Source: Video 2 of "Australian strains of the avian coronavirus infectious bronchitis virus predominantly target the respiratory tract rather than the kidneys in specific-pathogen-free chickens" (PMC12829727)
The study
The authors inoculate 2-week-old specific-pathogen-free chickens with one of six Australian IBV strains, or with virus-free medium as a control, add uninfected in-contact birds to the infected groups, and compare the strains' effects on the airway and other organs 5 and 9 days later.

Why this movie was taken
It is one of two example videos illustrating how tracheal sections were scored for ciliary activity. Rings cut from the upper trachea were placed in viral transport medium, kept at 37 °C in 5% CO2 and examined at 40× magnification on an inverted microscope. A section was scored negative for ciliostasis if ciliary movement was seen, and positive if all cilia were static. No stain or fluorescent marker is described for this assay. Single view, with no labels, clock or scale bar in the frames supplied. The bird's treatment group, the day of sampling, the frame interval and the playback speed are not stated for this video.

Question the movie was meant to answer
Is there any ciliary movement in this tracheal section, and if so, where?

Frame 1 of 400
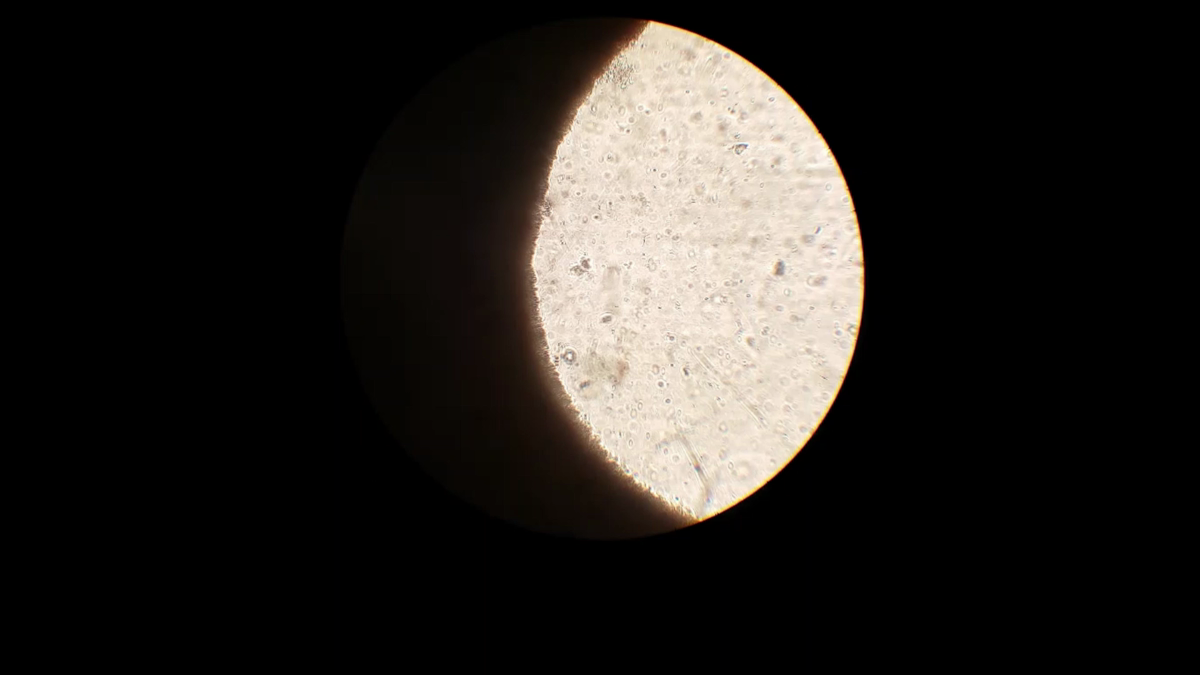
The trachea's inner wall is cut here in a ring, and its curved tissue, too thick to pass light, surrounds a lumen filled with transport medium; the concave edge fits the luminal face of the ring. In a healthy chicken, this surface is a pseudostratified epithelium of multiciliated cells interspersed with mucus-secreting cells. Dynein motors, powered by ATP, slide the microtubule doublets inside each cilium past one another, and the bending cilia beat in coordinated waves that carry mucus and trapped particles toward the larynx. IBV infects this epithelium, and in earlier work infection has stopped ciliary beating and stripped cilia and whole cells from the surface. The assay asks only whether any cilia still move.

The epithelial border carries a fine, ragged fringe along much of its length, clearest along the lower wall, so surface projections, probably ciliary tufts, seem to persist, although uneven cut tissue or adherent mucus could contribute. The lumen holds many small round to oval bodies, probably shed epithelial cells, blood cells released by cutting and debris, along with strands that may be mucus or fibres. Such material could come from infection or from sectioning. A fringe in one still frame cannot show beating, so ciliary function is undetermined; movement of the fringe, or of particles swept along it, would reveal it.

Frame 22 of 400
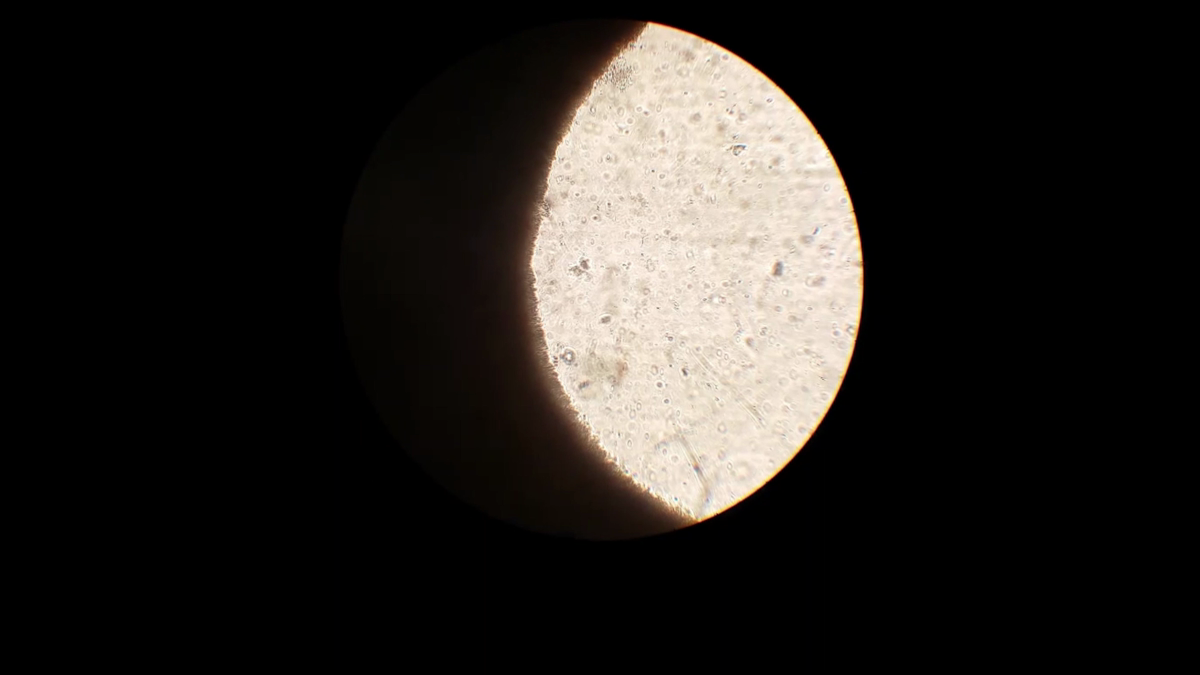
The epithelium shows no detectable ciliary work over this interval. The fringe keeps the same ragged outline along the luminal border, and the cells and debris beside it hold their positions relative to one another and to the tissue; the slight shift of the whole scene, field edge included, is camera movement.

Beating cilia would normally stir the medium next to the epithelium and carry loose cells along the wall. The lack of such transport, even in the clumps closest to the border, fits cilia that are static here, perhaps because their motors have stopped or because the ciliated cells are damaged or lost. It is weak evidence, though: many of these bodies have probably settled on the dish floor, beneath any current, and short, fast strokes could be missed at this magnification and frame spacing. Ciliostasis is therefore favoured but not established, and its cause cannot be read from these frames.

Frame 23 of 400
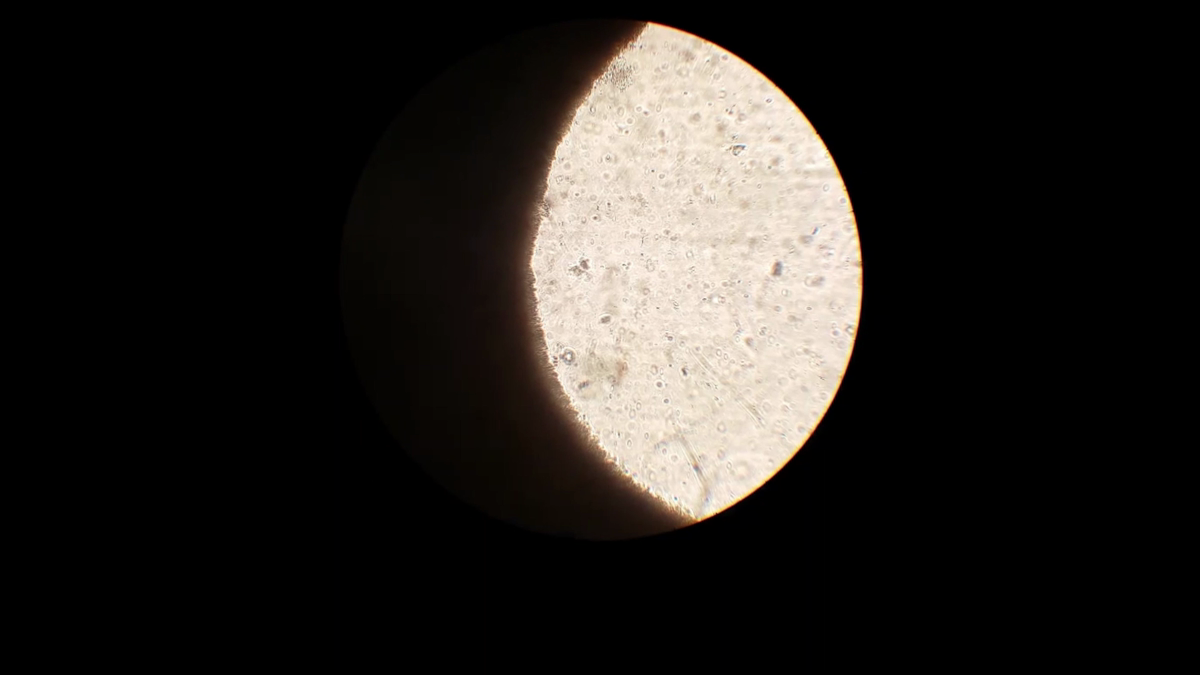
The epithelium shows no resolvable ciliary stroke across this single frame step. Along the lower wall the fringe keeps the same pattern of tufts and gaps, and the loose cells and strands nearby hold their places, so no current is evident beside the tissue.

Airway cilia typically beat many times a second when warm, so active cilia would often be caught at a different point of their stroke in the next frame. Here the fringe repeats itself as faithfully as the motionless cells beside it do. That favours stalled or absent cilia along this stretch, although bending too fine to resolve against the dark tissue edge, or mucus and cut tissue making up the visible outline, could also look unchanged.

The frame interval is unknown, so one step adds only a little to the earlier reading. The rest of the ring is out of view, and the section cannot yet be scored.

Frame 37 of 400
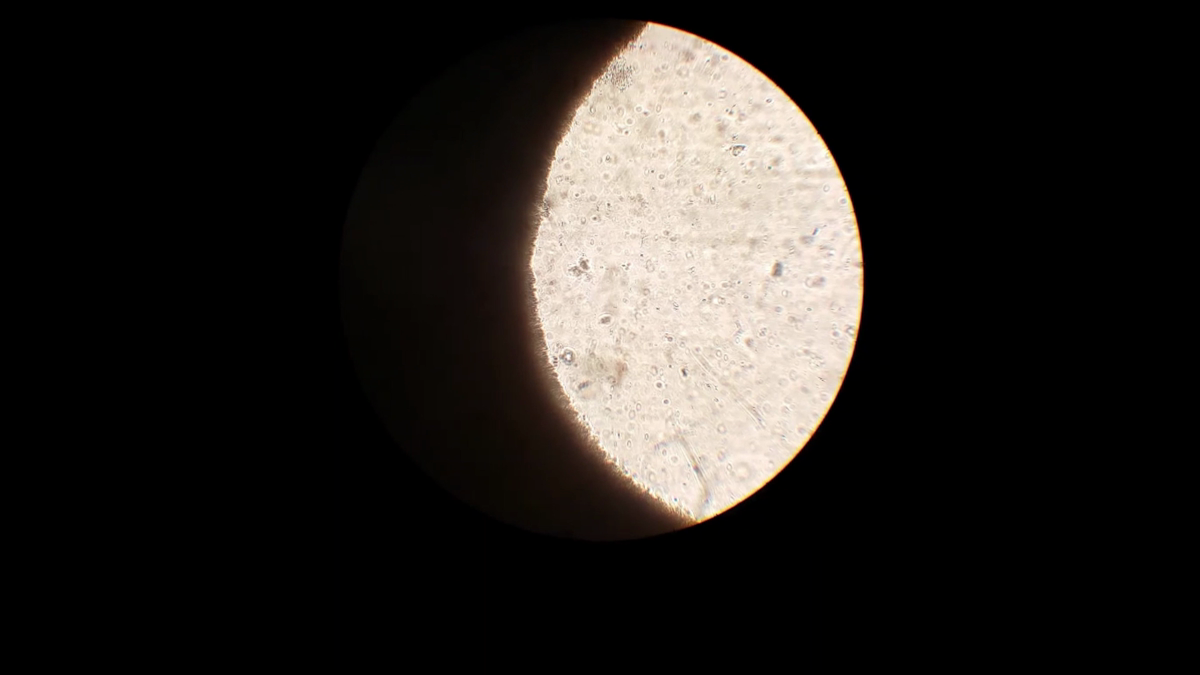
The epithelium still shows no detectable ciliary beating. Through these fourteen frames its fringe keeps the same tufts and gaps, with no ripple passing along the wall, and the loose cells neither drift noticeably nor circulate beside it. Cilia beating exactly in step with the camera could look frozen at any spacing, because every spacing is a whole number of frame intervals. Such locking is improbable here, since beat rate and phase normally vary between ciliated cells. Fine strokes hidden against the thick tissue remain possible.

The thin strand meeting the lower wall, perhaps mucus or a fibre, adds a modest clue: it keeps its curve without swaying, as expected if the nearby epithelium drives little or no flow, although a strand stuck to the dish would also stay still.

The case for static cilia along this visible stretch is therefore somewhat stronger than after the single-frame comparison. Whether viral damage, cutting or loss of cilia would explain it cannot be told, and the rest of the ring is unseen.

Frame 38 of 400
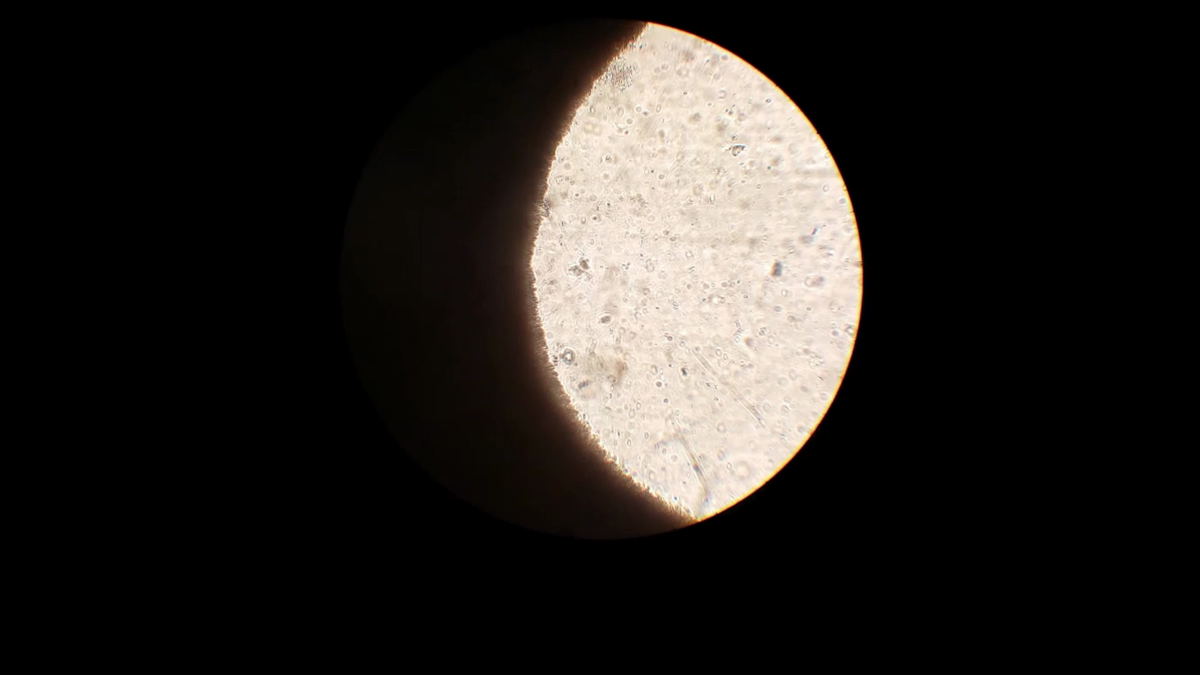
The tracheal epithelium shows no visible change in activity over this single frame step. The tufts and gaps along the lower wall persist, and the loose cells, the nearby strand and the tissue shift slightly together with the field edge, so the small displacement is camera movement and not cilia-driven flow.

Strokes blurred within each exposure would also leave an unchanged outline. A rapidly sweeping tuft should then look soft-edged, whereas the bumps and gaps here keep their contrast from one frame to the next, which makes vigorous beating unlikely but does not exclude strokes finer than the image can resolve.

This step therefore adds little. Ciliary movement remains undetected along the visible wall, compatible with stalled or lost cilia but also with beating too fine to resolve, and it says nothing about the rest of the ring.

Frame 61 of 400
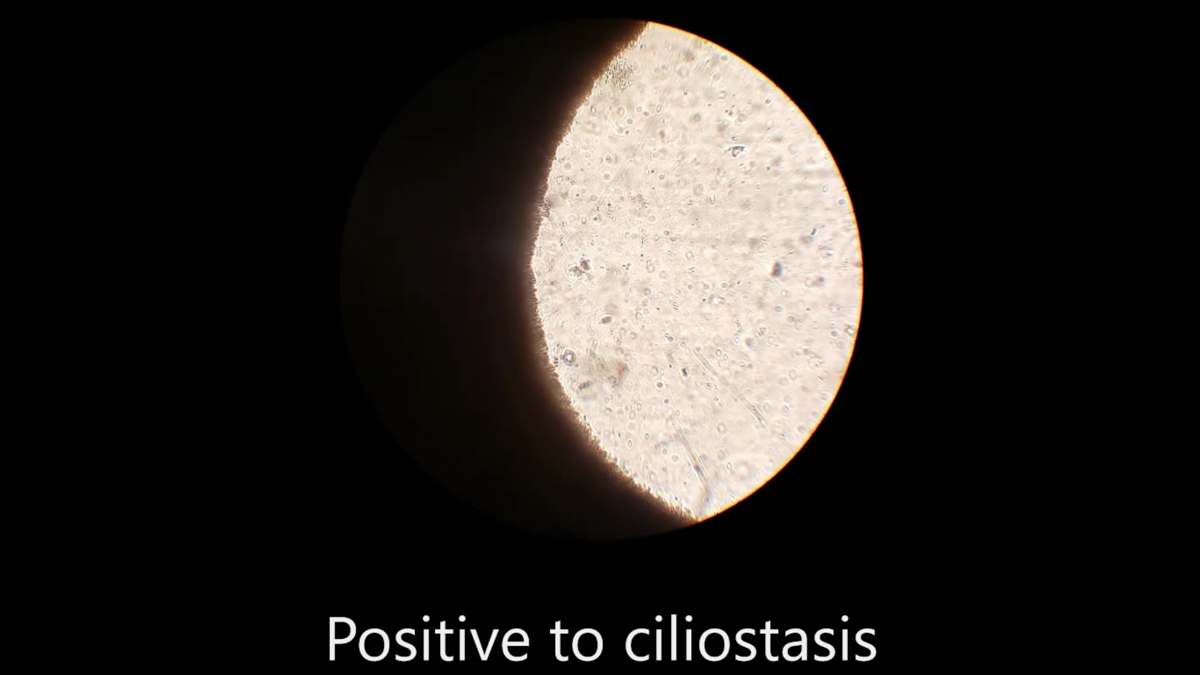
The tracheal epithelium shows no resolved ciliary movement, and the authors' caption, which now appears, scores this section "Positive to ciliostasis", meaning they judged all its cilia static. That updates my earlier statement that the section could not yet be scored. The score is theirs and presumably rests on live viewing of the section; these frames agree with it only for the visible wall, where the tufts and gaps persist and the loose cells and attached strand keep their places with no current carrying them.

If the fringe does include cilia, the surface may have lost its motion without being fully stripped, as could happen if dynein-driven bending fails in injured cells before the cilia are shed. That is a guess, since mucus or cut tissue could make the same outline. In a living airway, static cilia would leave mucus and trapped bacteria uncleared. The score describes lost function, not its cause, and the bird's treatment group is not stated.

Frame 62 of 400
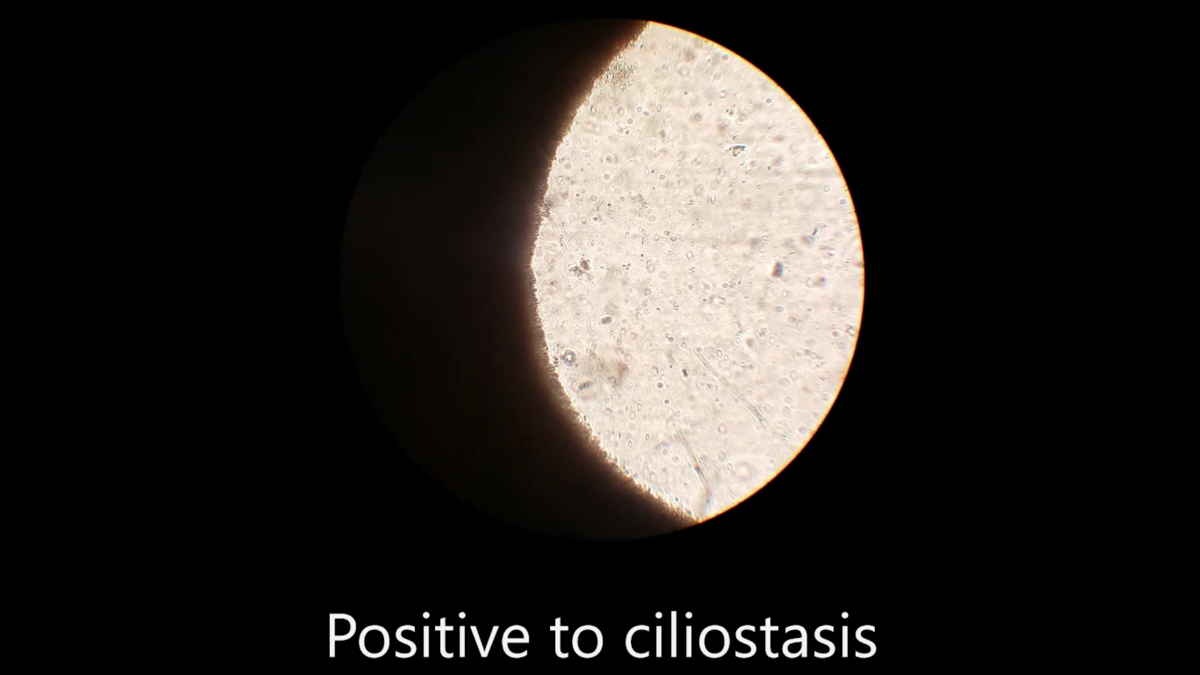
The tracheal epithelium shows no resolvable ciliary stroke or cilia-driven flow over this single frame step. Along the lower wall the tufts and gaps keep their pattern, and the small bodies just off the fringe, which would be the first to be swept along by a beating surface, hold their spacing to it and to each other. The attached strand also keeps its bend.

This stillness remains compatible with the authors' positive score, but one more step adds almost no independent evidence. It cannot distinguish cilia that are present but no longer bending from a surface that has lost them, and strokes too fine to resolve against the thick tissue are still not excluded by these frames alone. Nor does it reveal whether infection or another injury stopped the cilia.

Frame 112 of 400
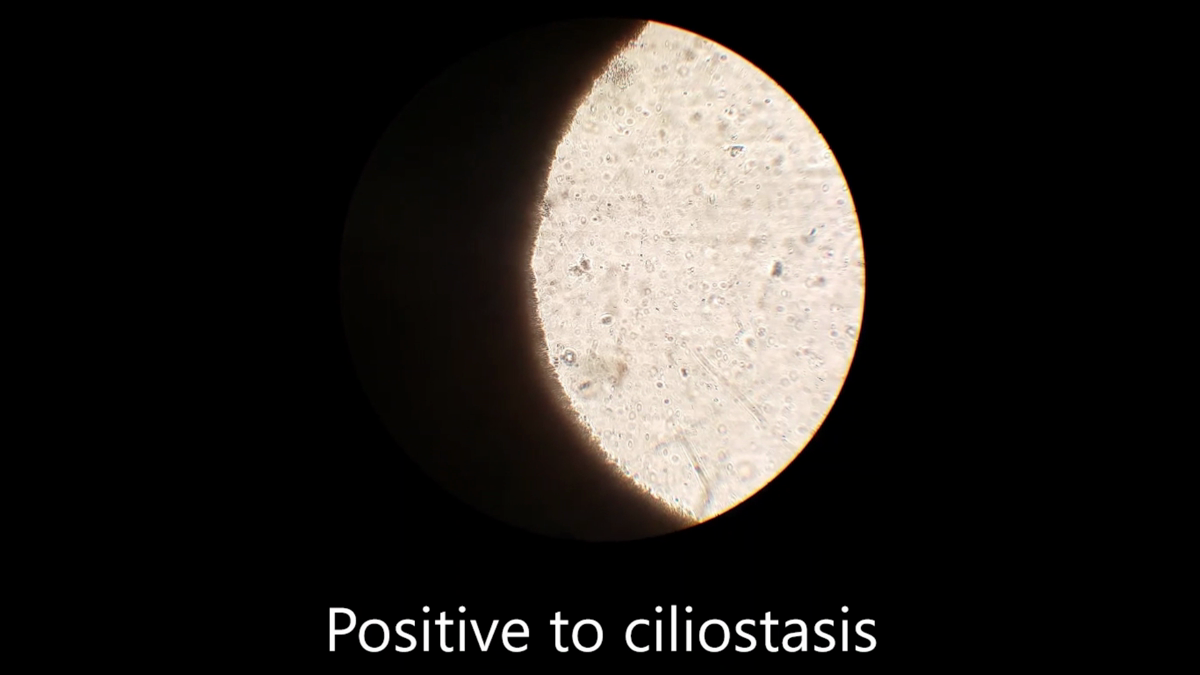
The tracheal epithelium still shows no detectable ciliary work over this longer, fifty-frame interval, but the medium in the lumen is not perfectly still. The fringe retains its tufts and gaps, the attached strand keeps its bend, and the clumps and single cells beside the luminal border end where they began. Farther out, a few loose cells have crept toward the visible wall past neighbours that stay put, the fastest by about a sixth of the length of a typical oval cell.

A beating surface drives the medium fastest in the layer against it, with the effect fading into the lumen. This creep has the opposite pattern, so it is probably passive: convection, slow settling or flow from outside the view. Sustained clearance along the visible wall is therefore unlikely, in keeping with the authors' positive score.

The still cells are poor flow tracers, since many have probably settled or stuck, so feeble beating that fails to move them remains possible. The cilia, if present, may have lost dynein-driven bending through cell injury or energy failure, but nothing here identifies the cause.

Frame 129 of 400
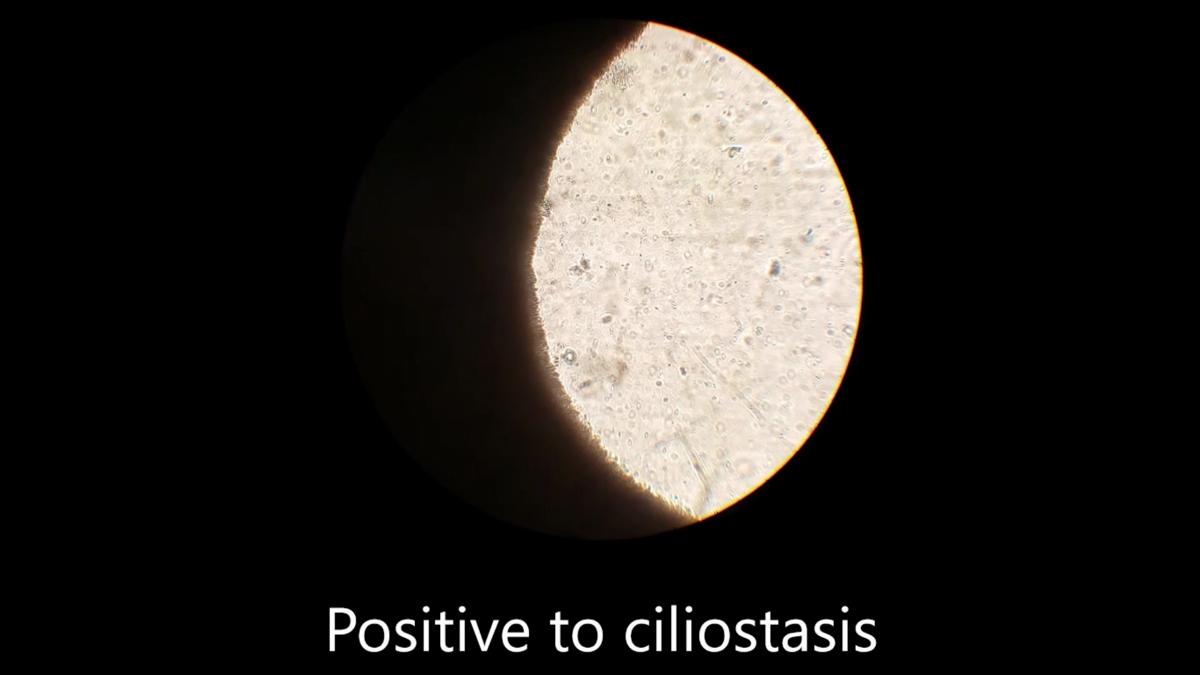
The tracheal epithelium remains without detectable ciliary beating or transport, and no stretch of the visible wall wakes up during these seventeen frames. A few surviving ciliated cells would be expected to make a local flicker in the fringe or nudge nearby bodies. Instead, the tufts and gaps persist, the clumps beside the wall keep their spacing, and the attached strand holds its bend throughout. The slight displacement of the loose bodies is shared with the field edge, so it is camera movement.

This agrees with the authors' positive score, although very fine strokes at the thick border could still escape these frames. Cold slows cilia in other airway preparations, but these rings were kept at 37 °C, which makes simple chilling a less likely explanation unless the section cooled on the microscope. Stalled motors, injured cells or lost cilia all remain possible, and the frames cannot separate them.

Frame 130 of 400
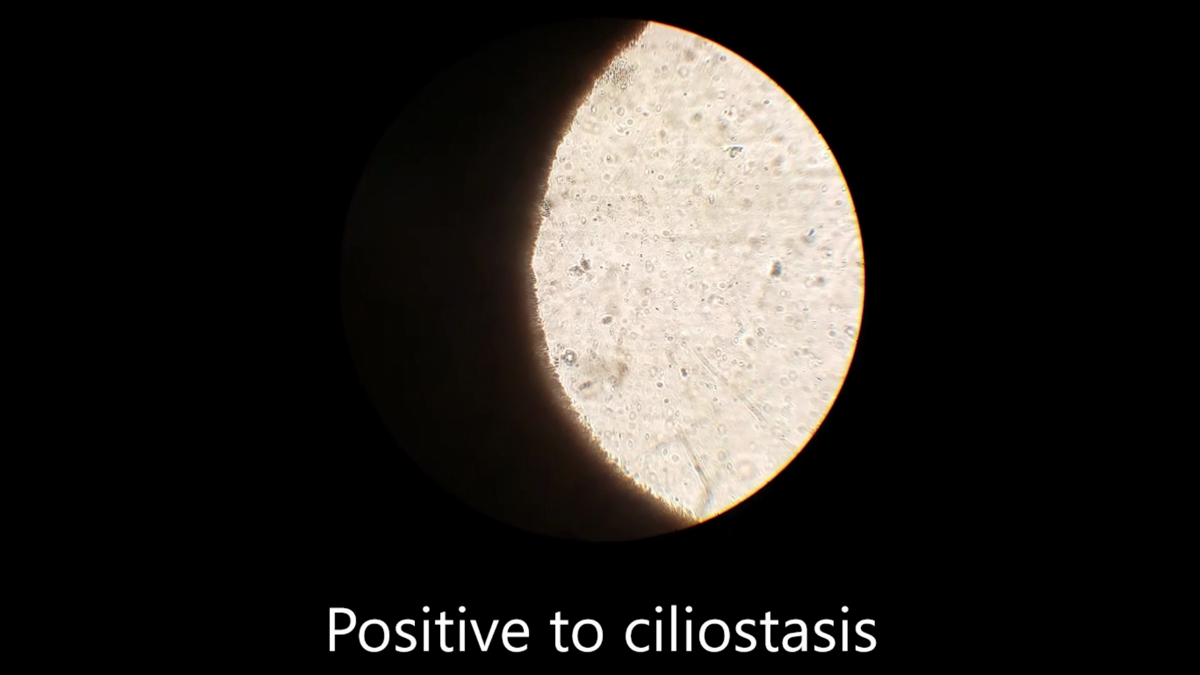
The tracheal epithelium shows no resolvable ciliary stroke or cilia-driven flow over this single frame step. Beating cilia would move the medium fastest in the thin layer against the wall, with the effect fading into the lumen. Here the loose cells beside the epithelium barely shift, while those farther out shift slightly more, together with the field edge. That pattern is the reverse of ciliary transport and fits a small camera movement or change of scale. The fringe along the lower wall keeps its tufts and gaps, and the attached strand keeps its bend.

The step agrees with the authors' positive score but adds little to the longer comparisons. If cilia remain in the fringe, they are probably no longer bending, though strokes too fine to see against the thick tissue are not excluded, and the cause of the stillness remains unknown.

